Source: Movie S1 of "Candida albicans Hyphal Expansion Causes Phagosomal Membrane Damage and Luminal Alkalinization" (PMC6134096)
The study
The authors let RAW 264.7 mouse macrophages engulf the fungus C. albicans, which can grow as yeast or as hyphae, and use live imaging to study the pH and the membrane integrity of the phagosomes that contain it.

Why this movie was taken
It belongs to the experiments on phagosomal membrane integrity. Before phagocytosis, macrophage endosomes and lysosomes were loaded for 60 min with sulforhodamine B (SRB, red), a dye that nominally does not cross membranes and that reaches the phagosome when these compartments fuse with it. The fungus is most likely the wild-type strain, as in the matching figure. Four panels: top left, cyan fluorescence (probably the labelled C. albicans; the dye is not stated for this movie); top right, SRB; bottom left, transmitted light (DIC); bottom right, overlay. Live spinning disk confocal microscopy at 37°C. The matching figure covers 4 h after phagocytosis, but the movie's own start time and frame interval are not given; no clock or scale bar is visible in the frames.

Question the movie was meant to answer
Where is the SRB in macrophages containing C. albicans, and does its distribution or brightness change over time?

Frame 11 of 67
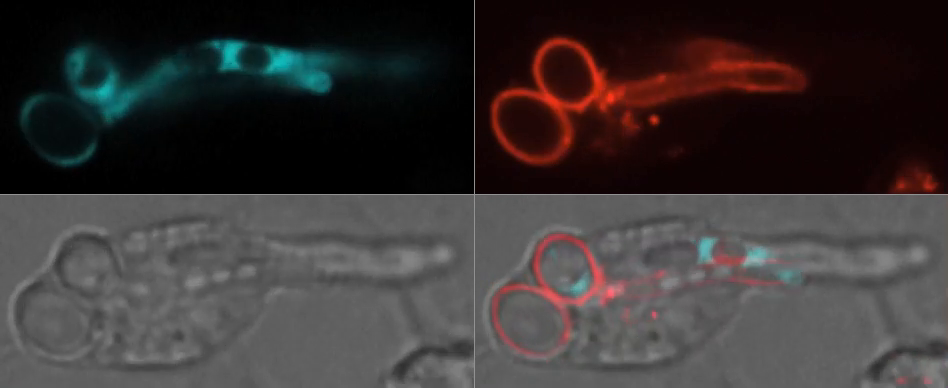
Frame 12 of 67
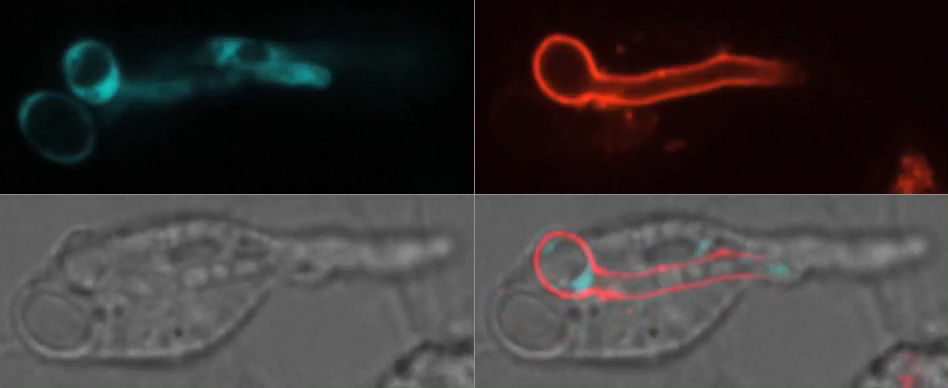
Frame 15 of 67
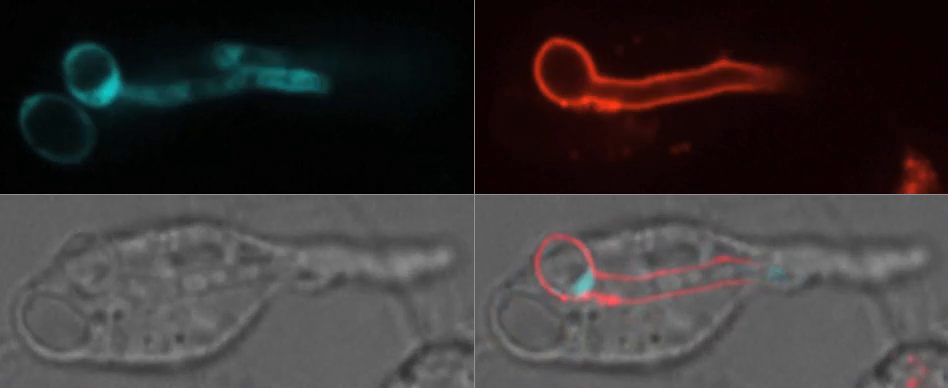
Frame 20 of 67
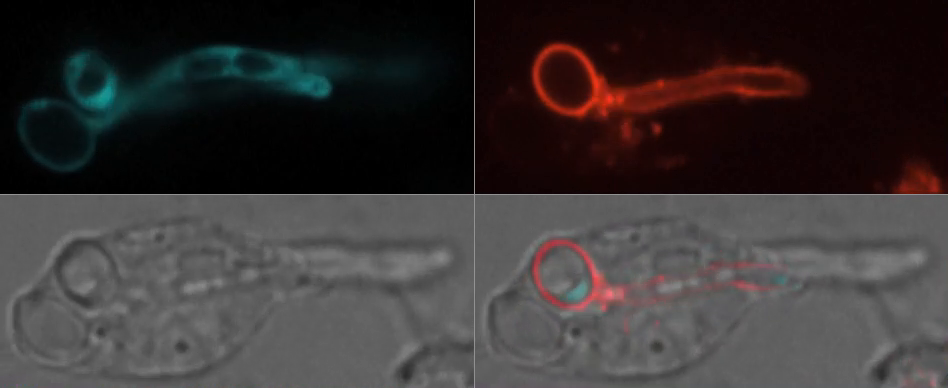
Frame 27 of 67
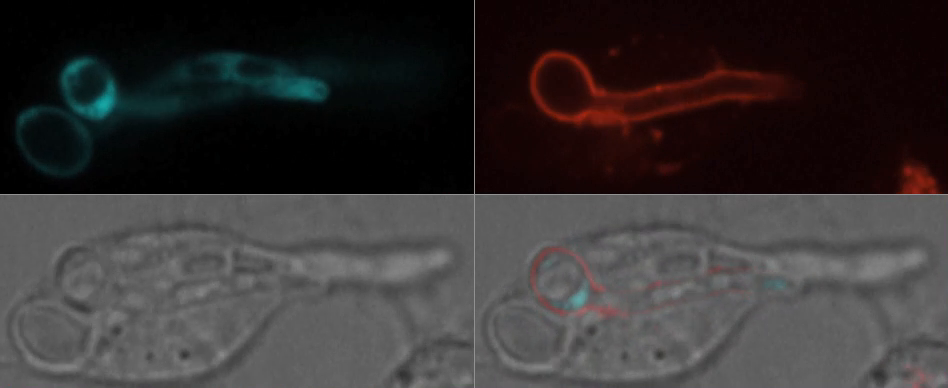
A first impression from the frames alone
Two phagosomes in one cytoplasm fail in two different ways: one empties within one interval, the other over about 30 frames. Seen: the larger cell's SRB rim is bright at frame 11 and absent at 12, while the adjacent rim stays bright. That second rim holds through about frame 21, then fades smoothly while staying continuous. Inference: the host cell, dye load and illumination are shared, so the difference must lie in the compartments themselves. It could be a tear versus small pores, or one mechanism acting on different lumen volumes. The plateau before frame 22 suggests that a breach begins at a definite time. Bleaching would not wait. The kinetics might separate mechanical rupture from toxin-like permeabilization within a single cell.

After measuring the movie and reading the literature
Neighbouring fungal compartments lose dye suddenly or slowly
In one filmed macrophage, the dye around one fungal cell disappeared between two consecutive frames, while the dye around its neighbour dimmed only slightly at first and then faded over about 20 frames.

What could not be tested comes first: there is one macrophage, no clock, no z-stack and no second dye. The movie can show different courses of dye loss, but not their cause.

The contrast itself is real. In this cell two hypha-bearing fungi lie in adjacent SRB-lined compartments; the first reader missed the larger cell's own hypha. The larger cell's red rim is about 132 above background in frames 7-11 and 11 in frames 12-13, and never returns. The view refocuses at that step, but the same cell's cyan rim hardly changes. The red outline of its hypha is absent later too. The adjacent rim is bright at frame 12, about a fifth dimmer by frame 21, then loses most of its dye by frame 40. A sigmoid with half-loss at frame 27.5 describes it best. The sampled rim is unclipped, and a neighbouring macrophage dims only about 15% over frames 12-54, so bleaching does not explain the loss.

The first reader inferred that the compartments themselves differ. Different timing under shared illumination supports that, 1 pair in 1 cell. It does not separate a tear from small pores. The slow leak speeds up until about frame 30, but its relative rate is then nearly constant, which one fixed opening could give. Lumen volume, self-quenching and repeated repair remain possible. Three results are awkward for a simple rupture into cytosol: no cytosolic rise at frame 12, no measurable lengthening of the lower hypha, and a new notch in the host protrusion at frame 12, which could mean elapsed time.

Movie S3 gives a weak repeat. In one GPN-treated cell with yeast-locked fungus, one phagosome darkens between frames 5 and 6 and the other fades until frame 19 and then disappears. Both steps coincide with the largest DIC jumps among its image-to-image steps, and a corner cell dims too. It supports unequal timing better than two distinct modes.

The paper reports progressive SRB loss, favours mechanical rupture and proposes repairable tears. Fig. 4 counts positive phagosomes, and Fig. 5 shows unequal timing in one cell without comment. Bacterial vacuoles are known to pass from gradual to catastrophic damage. What remains is a clear single-cell example of variation that the paper's model already allows. Timed z-stacks with two dye sizes, across many two-phagosome cells, would show whether sudden and slow losses are really different kinds of damage.

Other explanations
1. Same kind of breach in both, different lumen volume, geometry or dye load: about 20%. Prior rims were similar (132 and 160) and the fast compartment looked the larger, which does not favour it, but lumen volume was not measured.
2. Unrecorded time gap at frames 11-12 hiding a gradual loss: about 15%. DIC residual 6.7 is within other refocus steps (6.2-7.9 at 6, 7, 18), but the new notch that persists from frame 12 would fit extra time.
3. Opening to the medium, or removal of dye by vesicles, instead of leak into cytosol: about 12%. Absence of a cytosolic rise at 12 leaves it open; the later rise (22.5-24.5 at 18-22) is confounded by a rising outside box (13.5 to 16.7).
4. Focus alone for the sudden loss: below 3% (cyan rim kept, red never returns on later refocusing).
5. Bleaching alone for the slow loss: below 5%.
Self-quenching of SRB could shape the shoulder under any of these; not measured.

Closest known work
Nearest: PMC6134096 (source, passages opened): same assay, progressive SRB loss, rupture, repairable tears, and unequal timing visible in Fig. 5. Left as new: only the direct contrast of a one-interval and a roughly 20-frame loss in 1 macrophage. PMC7416114 (passages opened): bacterial vacuoles expose sphingomyelin gradually, then galectin-8 appears abruptly; similar small-then-large damage, but sequential in one vacuole. PMC7713255 (passages opened): early SRB leak when lysosome insertion is blocked; no within-cell comparison in the passages. PMC6199499 (passages opened): commentary on the source, little role for candidalysin. PMC10581180 (passages opened): repair machinery gradually recruited to expanding phagosomes. PMC11482207 (passages opened): hyphal tips in macrophages can stop elongating. PMC8755444 (abstract only): repair at epithelial invasion pockets.

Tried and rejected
Free ellipse fit drifted, replaced by a bounded grid fit. Cytosolic mass balance failed because of haze and a changing outside level. No reliable dye-loss front along the hypha. Hyphal growth could not serve as a clock. Cyan loss in the upper hypha (169 at frame 11, 108 at 12, later 50-90) is confounded by focus and bleaching. Dropped on review: the statements that loss keeps accelerating, that one fixed leak is excluded, and that Movie S3 shows both courses without candidalysin (ECE1 expression was not checked, and refocusing affects its steps).

